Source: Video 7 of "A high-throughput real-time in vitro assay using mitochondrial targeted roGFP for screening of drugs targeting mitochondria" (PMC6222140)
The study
The authors make human cancer cell lines stably expressing a redox-sensitive GFP targeted to mitochondria (mt-roGFP) and test them as a live-cell assay for compounds that act on mitochondria.

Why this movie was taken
It is one of a set of confocal time-lapses of different compounds. U2OS osteosarcoma cells expressing mt-roGFP were loaded with TMRM (red, reports mitochondrial membrane potential) and given the plant compound EGCG, with 10 nM TMRM in the medium; the dose for this movie is not stated. mt-roGFP is read as a 405/488 nm excitation ratio, which rises on oxidation. Four panels, not labelled, so assignments are inferred: top left, green mt-roGFP signal (excitation unsure); top right, DIC; bottom left, pseudo-coloured ratio (no colour key); bottom right, TMRM. The drug name is not printed; identification rests on caption and file number. The clock runs from 0 to about 29.5 h (1 day 05:30:06). The scale bars are too small to read.

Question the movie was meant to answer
Do TMRM signal, mt-roGFP ratio and cell appearance change in EGCG-treated cells, and if so when?

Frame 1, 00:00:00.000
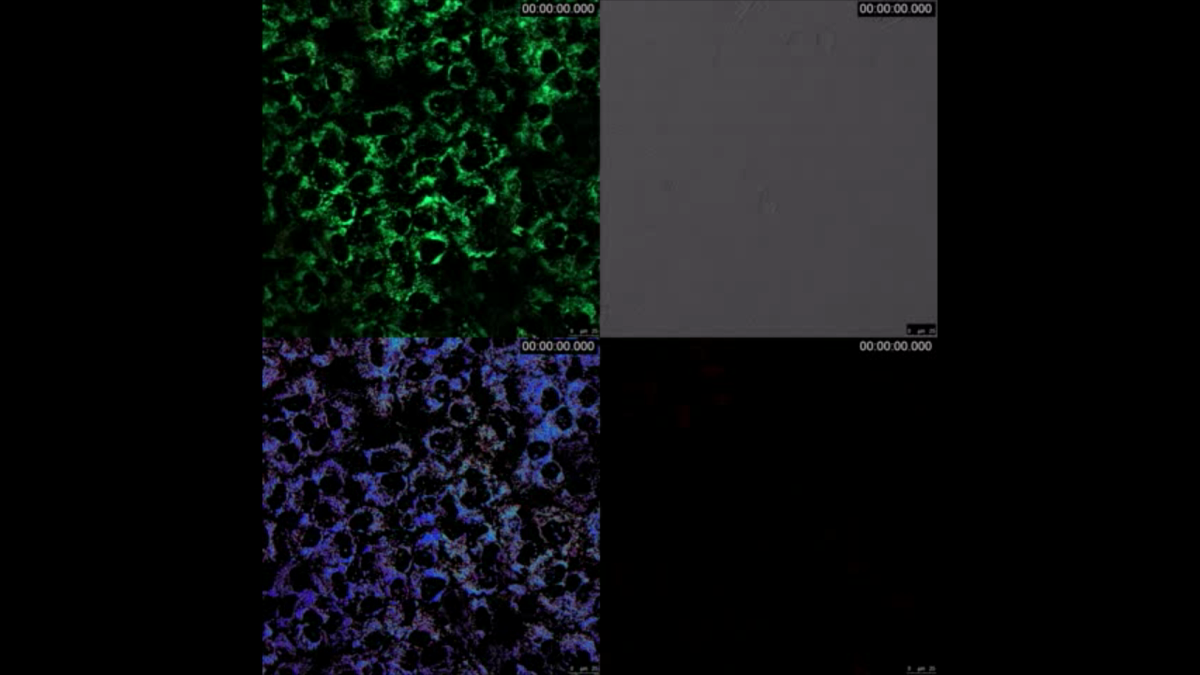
These U2OS cells form a crowded monolayer, each with a mitochondrial network wrapped around its nucleus. The respiratory chain pumps protons out of the matrix, and the resulting potential drives ATP synthesis and draws in the cation TMRM. Matrix glutathione and thioredoxin systems clear the peroxide that respiration generates. mt-roGFP carries a cysteine pair that, in other work, equilibrates mainly with glutathione through glutaredoxins, so its ratio follows matrix thiol redox state. EGCG could push this system either way: it can scavenge radicals, but it also auto-oxidises in culture medium within minutes, producing hydrogen peroxide [PMC9495782]. The experiment asks whether potential, redox state or cell integrity gives way, and in what order.

At time zero the cells look intact: mt-roGFP fills granular to thread-like perinuclear mitochondria and leaves nuclei dark, as expected for correct matrix targeting. Most cells share a similar ratio near the low end of the display scale. No key is printed, but in the authors' CCCP/valinomycin and camptothecin recordings mitochondria move away from that end as TMRM is lost, so this baseline is probably mostly reduced. TMRM shows only a few trace patches, although the same line shows it brightly at the start of the camptothecin and staurosporine recordings. The resveratrol recording is blank too, so missing stain or display scaling is likelier than depolarisation. DIC contrast is too faint to judge cell shape, beyond a few outlines.

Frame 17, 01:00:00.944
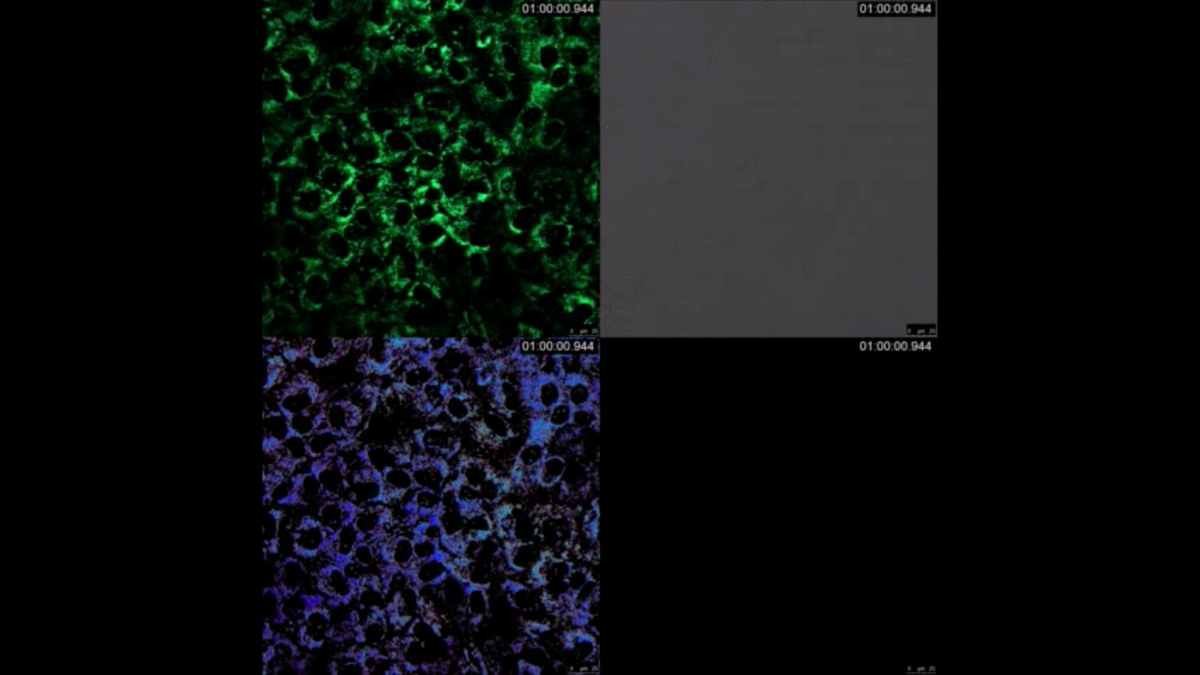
The mitochondria hold a steady matrix redox balance through this first hour: most cells keep a similar mt-roGFP ratio, with no shared shift across the monolayer. If EGCG is generating peroxide, the matrix thiol systems are probably matching it so far, or little is reaching the matrix. The modest ratio differences between groups of neighbours persist at both later time points, which makes random noise a weaker explanation; stable metabolic differences or uneven optics across the field remain possible.

The cells reposition slightly and their nuclei change outline, but the networks stay perinuclear and mostly granular to thread-like, without widespread swelling or collapse. A couple of rounded outlines in DIC fade by one hour; re-spreading, detachment and focus change cannot be separated here.

The few trace TMRM patches are gone by half an hour, and nothing builds up afterwards. Because TMRM usually equilibrates within about an hour, slow loading now looks less likely than absent stain or a display cutoff, though real early depolarisation cannot be excluded.

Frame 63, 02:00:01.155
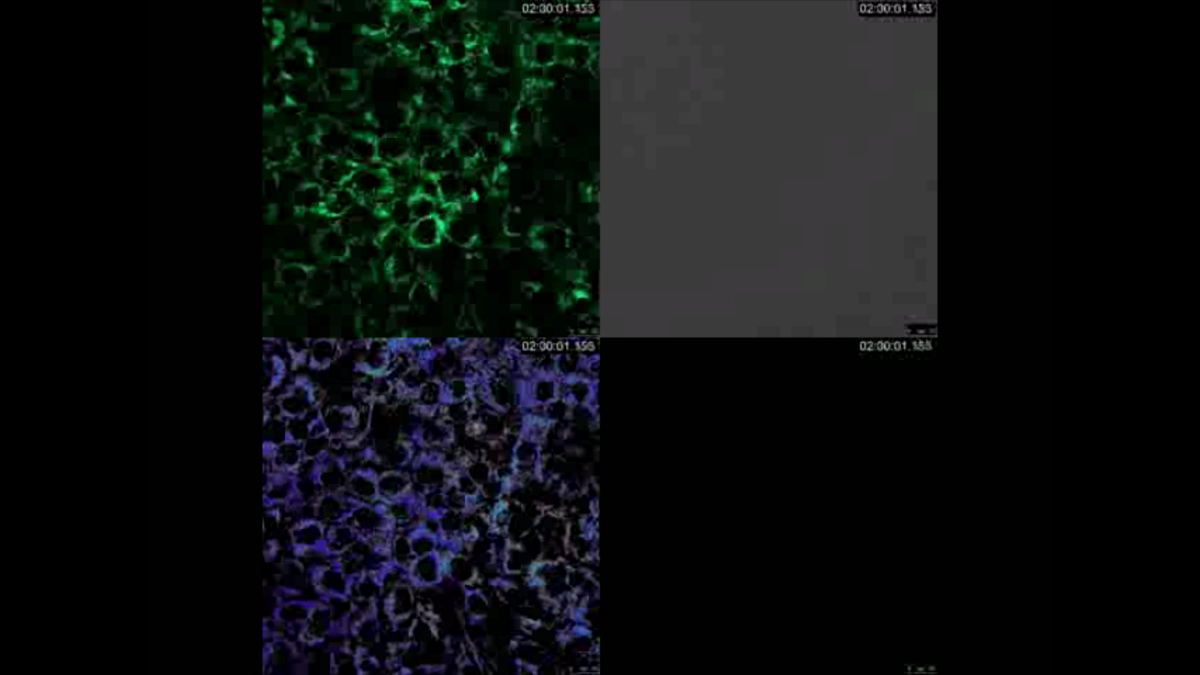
The cells still hold their matrix thiol balance two hours in: the mt-roGFP ratio shows no shared shift, and the same regional differences between neighbours persist. Any peroxide made from EGCG is therefore probably still being cleared, or is too little in the matrix to oxidise the sensor detectably. The ratio's muted look and the mitochondria's smeared outlines at the end come from video compression, so they are not evidence of oxidation, fragmentation or sensor loss.

The medium itself may be changing. Transmitted light through the DIC panel has fallen by about 14% since time zero, whereas it barely changes in the authors' resveratrol recording. Oxidised catechins probably brown the solution; lamp or focus drift is the alternative.

The cells do keep moving and reshaping. One near the centre now carries its mitochondria as a bright, nearly complete ring around a dark nucleus, and others draw theirs into narrow strands, including one beside a sparse gap. Ordinary crawling and crowding could explain this; the ringed cell may be rounding up, through either division or stress, but one cell does not show a drug effect.

TMRM stays undetectable, and DIC is too featureless to assess cell integrity.

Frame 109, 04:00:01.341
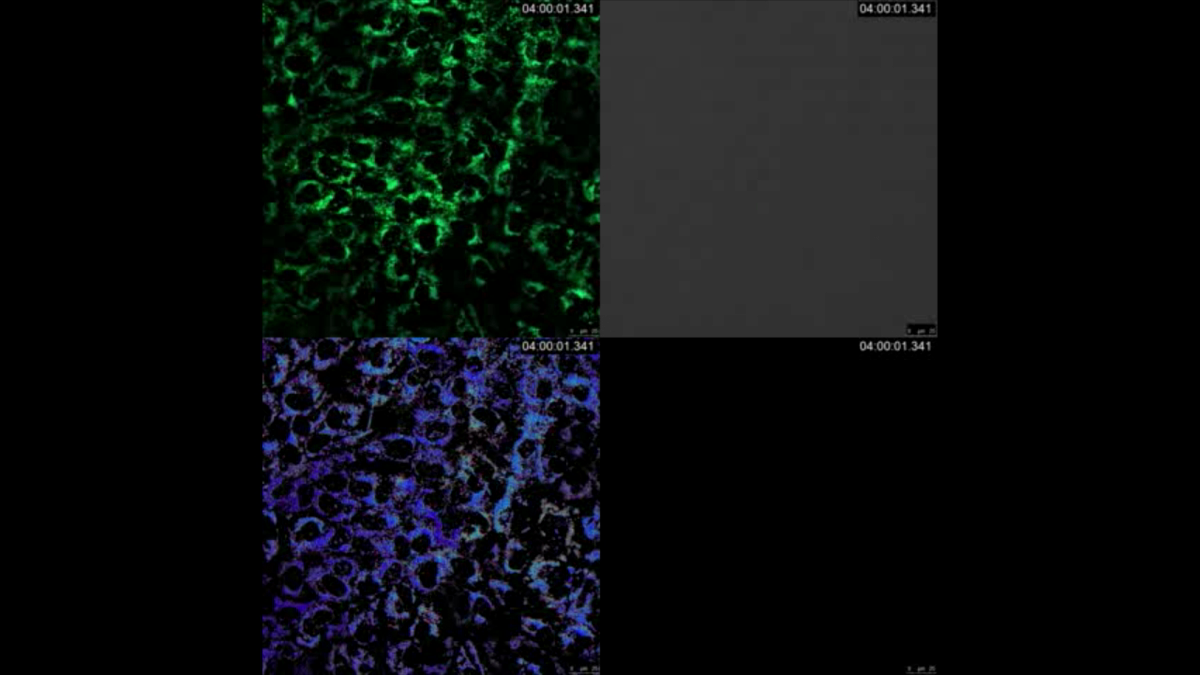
The monolayer begins to divide into two redox regions. In the crowded half the mt-roGFP ratio slips a little toward the reduced end by three hours and stays there at four, while the column bordering the sparse region keeps its ratio, so the two stand further apart. The shift is small and the raw sensor signal barely shows it. If real, it runs against the oxidation expected from EGCG peroxide, and thiol buffering or direct scavenging could produce it. Neighbouring cells keep distinct ratios as they move, which favours lasting cell-to-cell metabolic differences; in the dimmest cells, mottled ratios are probably weak-signal noise.

The mitochondria remain granular, perinuclear networks around dark nuclei, without collapse. The ringed cell near the centre neither divides nor shrinks: its mitochondria still surround an oval nucleus, now more unevenly. Two hours in this state makes my earlier suggestion of mitotic or stress rounding unlikely; it probably reflects perinuclear organisation in an interphase cell.

Transmitted light is now 28% below the start, so the medium is probably still darkening. TMRM stays undetectable and DIC shows no cell detail, so potential and membrane integrity remain unresolved.

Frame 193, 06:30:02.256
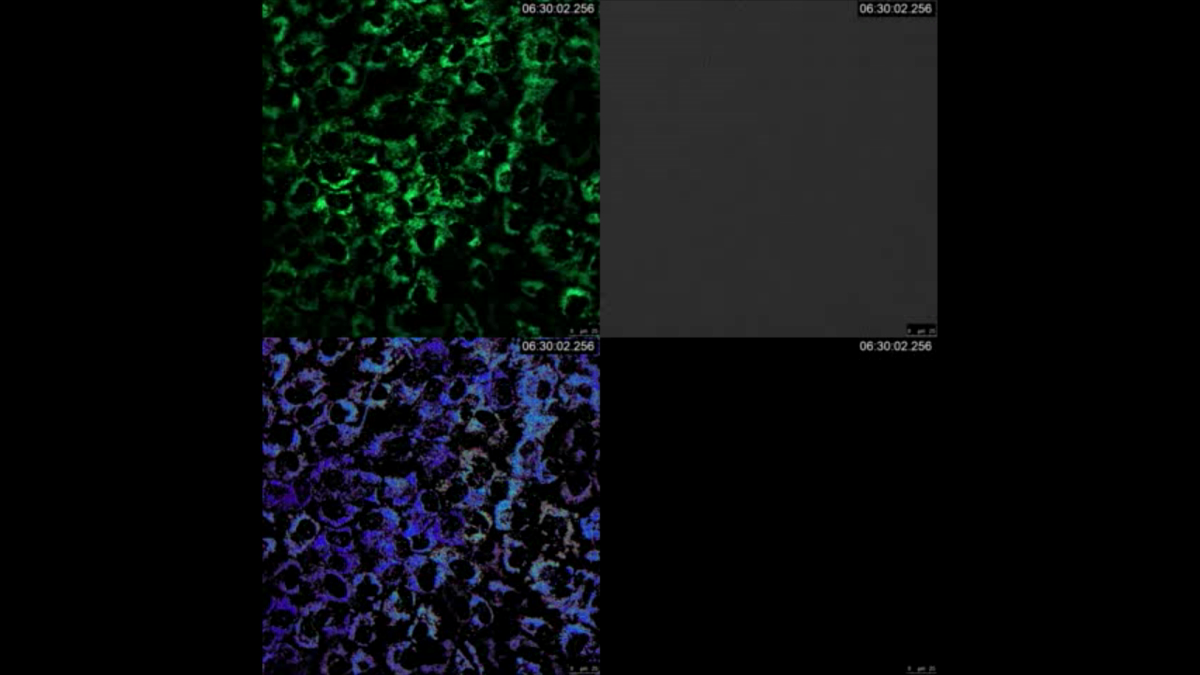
The redox regions keep separating, slowly and without injury. By six and a half hours the upper part of the column beside the sparse region has edged toward the oxidised end of the mt-roGFP ratio, while the crowded half remains slightly more reduced than at the start; averaged over the field, the ratio is nearly level. If EGCG makes most of its peroxide soon after addition, as it does in cell-free medium [PMC9495782], the cells have probably weathered that early phase, though the dose is unknown. The column's slow drift is compatible with mild oxidation or with a gradual optical change there.

The cells keep remodelling. At the lower end of that column, mitochondria that lay in a narrow strip now curve around a dark nucleus, probably because the cell has turned, shortened or moved in depth. The central ringed cell keeps its oval nucleus, but its mitochondrial signal is thinner and dimmer; redistribution or a focal shift is likelier than mitochondrial loss, because its neighbours' networks are maintained.

Transmitted light has now lost over a third of its starting level, consistent with continued browning of EGCG medium. TMRM and DIC still cannot resolve potential or membrane integrity.

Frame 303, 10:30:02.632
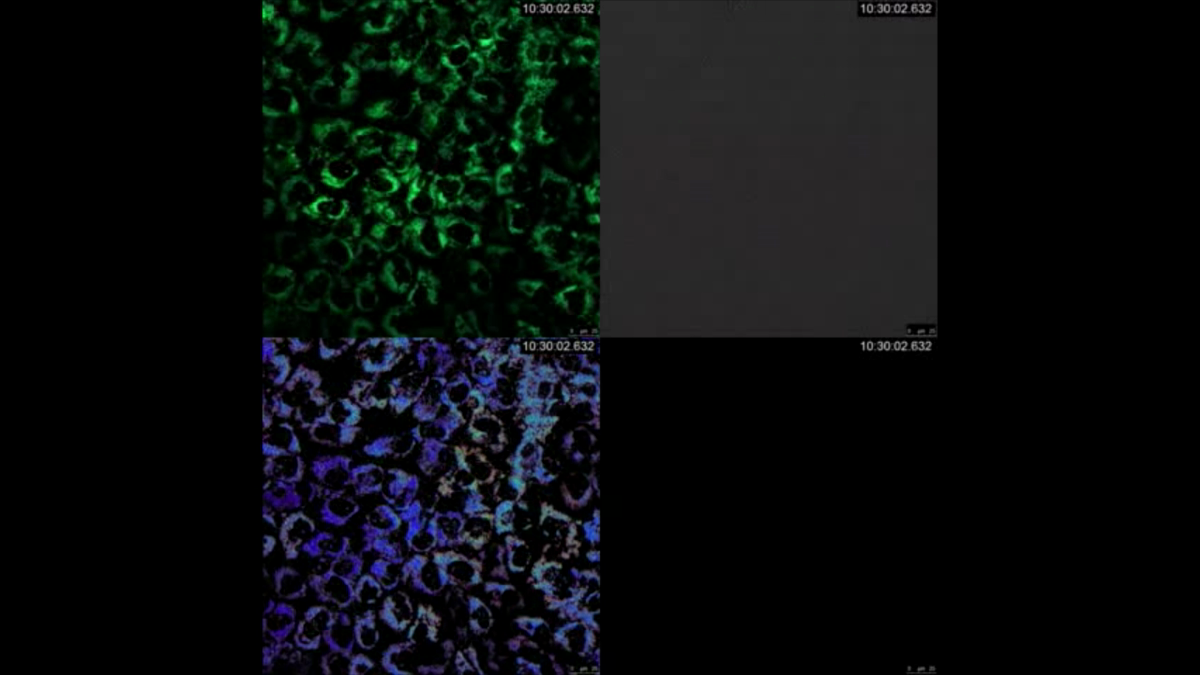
The cells reshape their networks around the nuclei while matrix redox shifts slightly across the whole field. Between six and a half and ten and a half hours, scattered granular networks, especially in the crowded half away from the sparse region, become better-defined rings and crescents. The area they occupy hardly changes, so microtubule motors are probably redistributing mitochondria within cells rather than cells retracting. Nuclei remain clearly excluded, and I see no widespread collapse.

The mt-roGFP ratio rises toward the oxidised end in every region from about 8.5 to 9.5 hours and holds. The rise is small and nearly simultaneous everywhere, so a shared redox change and an imaging drift are both possible. The upper column moves most, extending its earlier drift. A few cells between the centre and the column show a more mottled ratio, clearest from nine hours. They have weak sensor signal, so noise contributes, although local oxidation remains possible.

Transmitted light keeps falling, though more slowly. TMRM is still undetectable and DIC uninformative, so neither potential nor viability can be judged.

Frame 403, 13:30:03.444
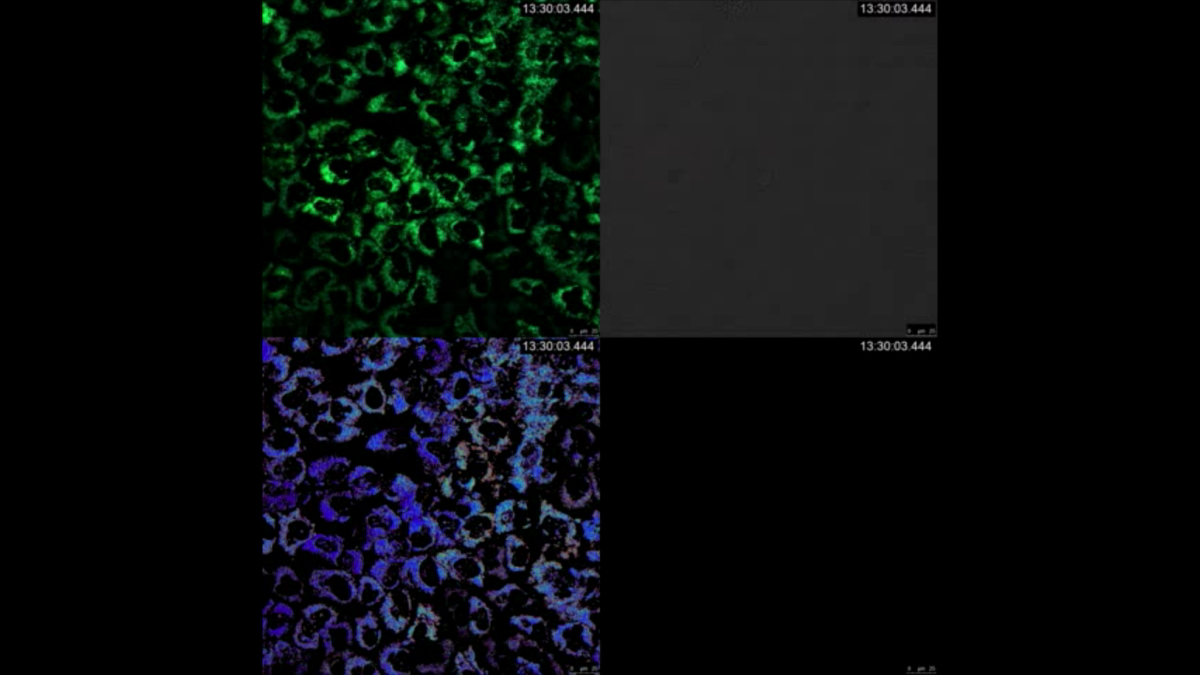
The cells continue rearranging their mitochondria, and the small field-wide ratio rise reverses: the mt-roGFP ratio holds until about twelve hours, then returns by 13.5 hours close to its level before the rise. Matrix thiols either recovered from a mild oxidation or never changed and the optics did; the near-synchronous return in all regions does not decide between them. The column and the mottled cells beside it still sit nearer the oxidised end than the crowded half, and the mottling neither spreads nor intensifies by the end, which weakens the case for progressive local oxidation.

The perinuclear arrangement persists but is not uniform. Near the elongated gap, one cell's mitochondria come to outline a clear oval nucleus from about twelve hours, while a bright cell in the crowded half changes from a nearly complete ring to a thick crescent on one side of its nucleus. Such opposite changes probably reflect microtubule-based transport, nuclear turning or crawling through the focal plane, rather than a single drug-driven collapse. Organelles look granular, but compression makes fragmentation hard to judge.

TMRM stays undetectable and DIC shows only faint traces, leaving potential and viability unresolved.

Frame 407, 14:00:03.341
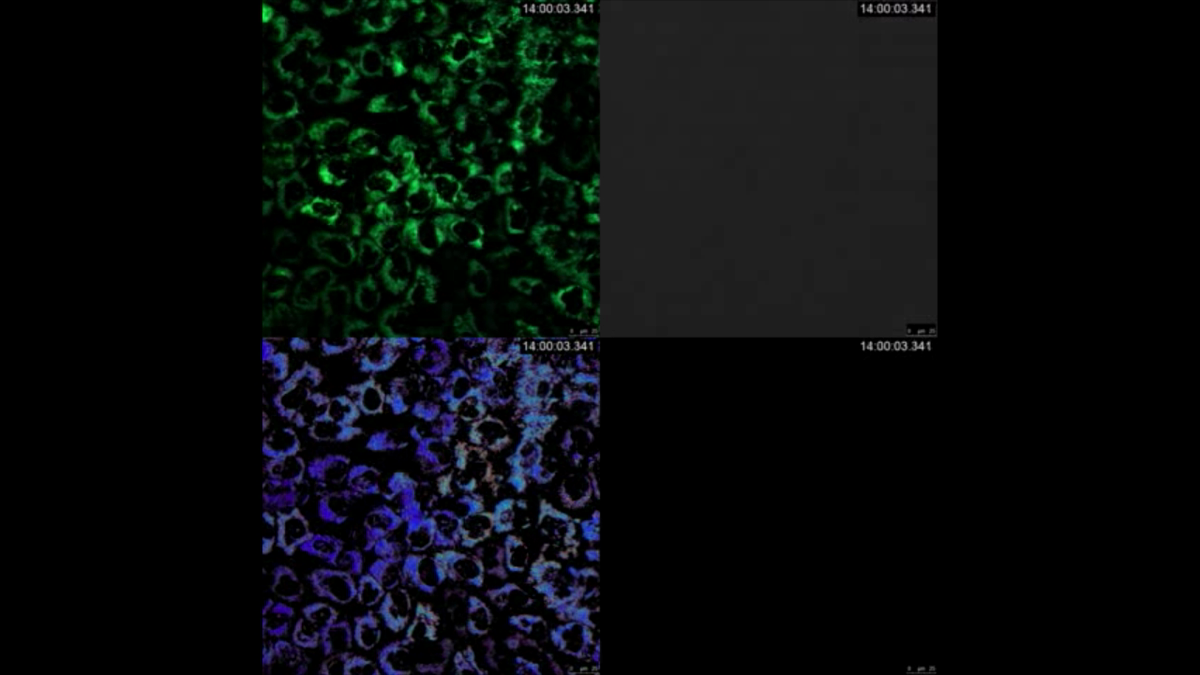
The cells hold both matrix redox balance and mitochondrial arrangement over this half hour. The mt-roGFP ratio keeps its pattern cell by cell: the distinct column, the mottled dim cells beside it and their neighbours all stay as they were. The slightly smoother, duller look is compression, so it does not indicate sensor loss or mitochondrial fusion. Fourteen hours in, matrix thiol systems are probably still matching any peroxide load, or little is reaching the matrix.

Rings and crescents around nuclei persist, including the thick crescent in the crowded half, so that cell's rearrangement has paused rather than continued toward collapse. Beside the elongated gap, one cell's strip of mitochondria looks more curved around a dark nucleus in the ratio, but its mt-roGFP signal changes little, so weak-signal masking is as likely as real movement.

Transmitted light drops by about 15% in this single step, unlike its gradual fall before. Neither the sensor signal nor the ratio changes with it, so the step is probably in the light path rather than the cells. TMRM remains undetectable. The faint DIC traces vanish with compression, which says nothing about cell loss.

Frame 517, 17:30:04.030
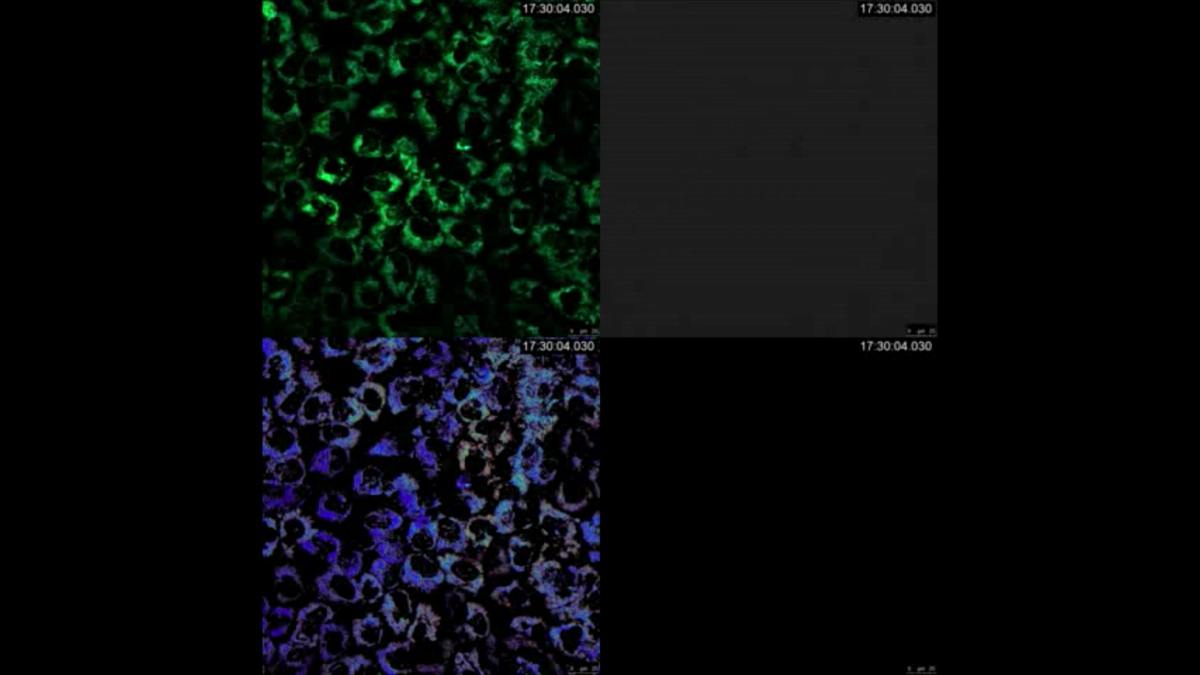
One cell beside the mottled group contracts and probably dies, while the rest of the monolayer keeps its matrix redox pattern. By fifteen hours its extended mitochondria have gathered into two bright mt-roGFP lobes flanking a dark centre; the bright area roughly halves by 17.5 hours. A faint DIC mark at the same place from about 15.5 hours supports real rounding. Mitosis can also round a cell, but persistence for about two and a half hours without visible daughters favours death, probably apoptosis; detachment is possible. After compaction its ratio falls toward the reduced end over about two hours, the opposite of the dying cells in the authors' camptothecin and staurosporine recordings. The raw two-excitation signal does not confirm that fall, so thickness or saturation may cause it. One death does not establish EGCG toxicity.

The neighbouring mottled cells persist, and the distinct column keeps its ratio. In the crowded half, the thick crescent opens back into a nearly complete ring, which supports reversible mitochondrial transport or nuclear turning over progressive collapse. Transmitted light is now about 60% below the start. TMRM remains undetectable.

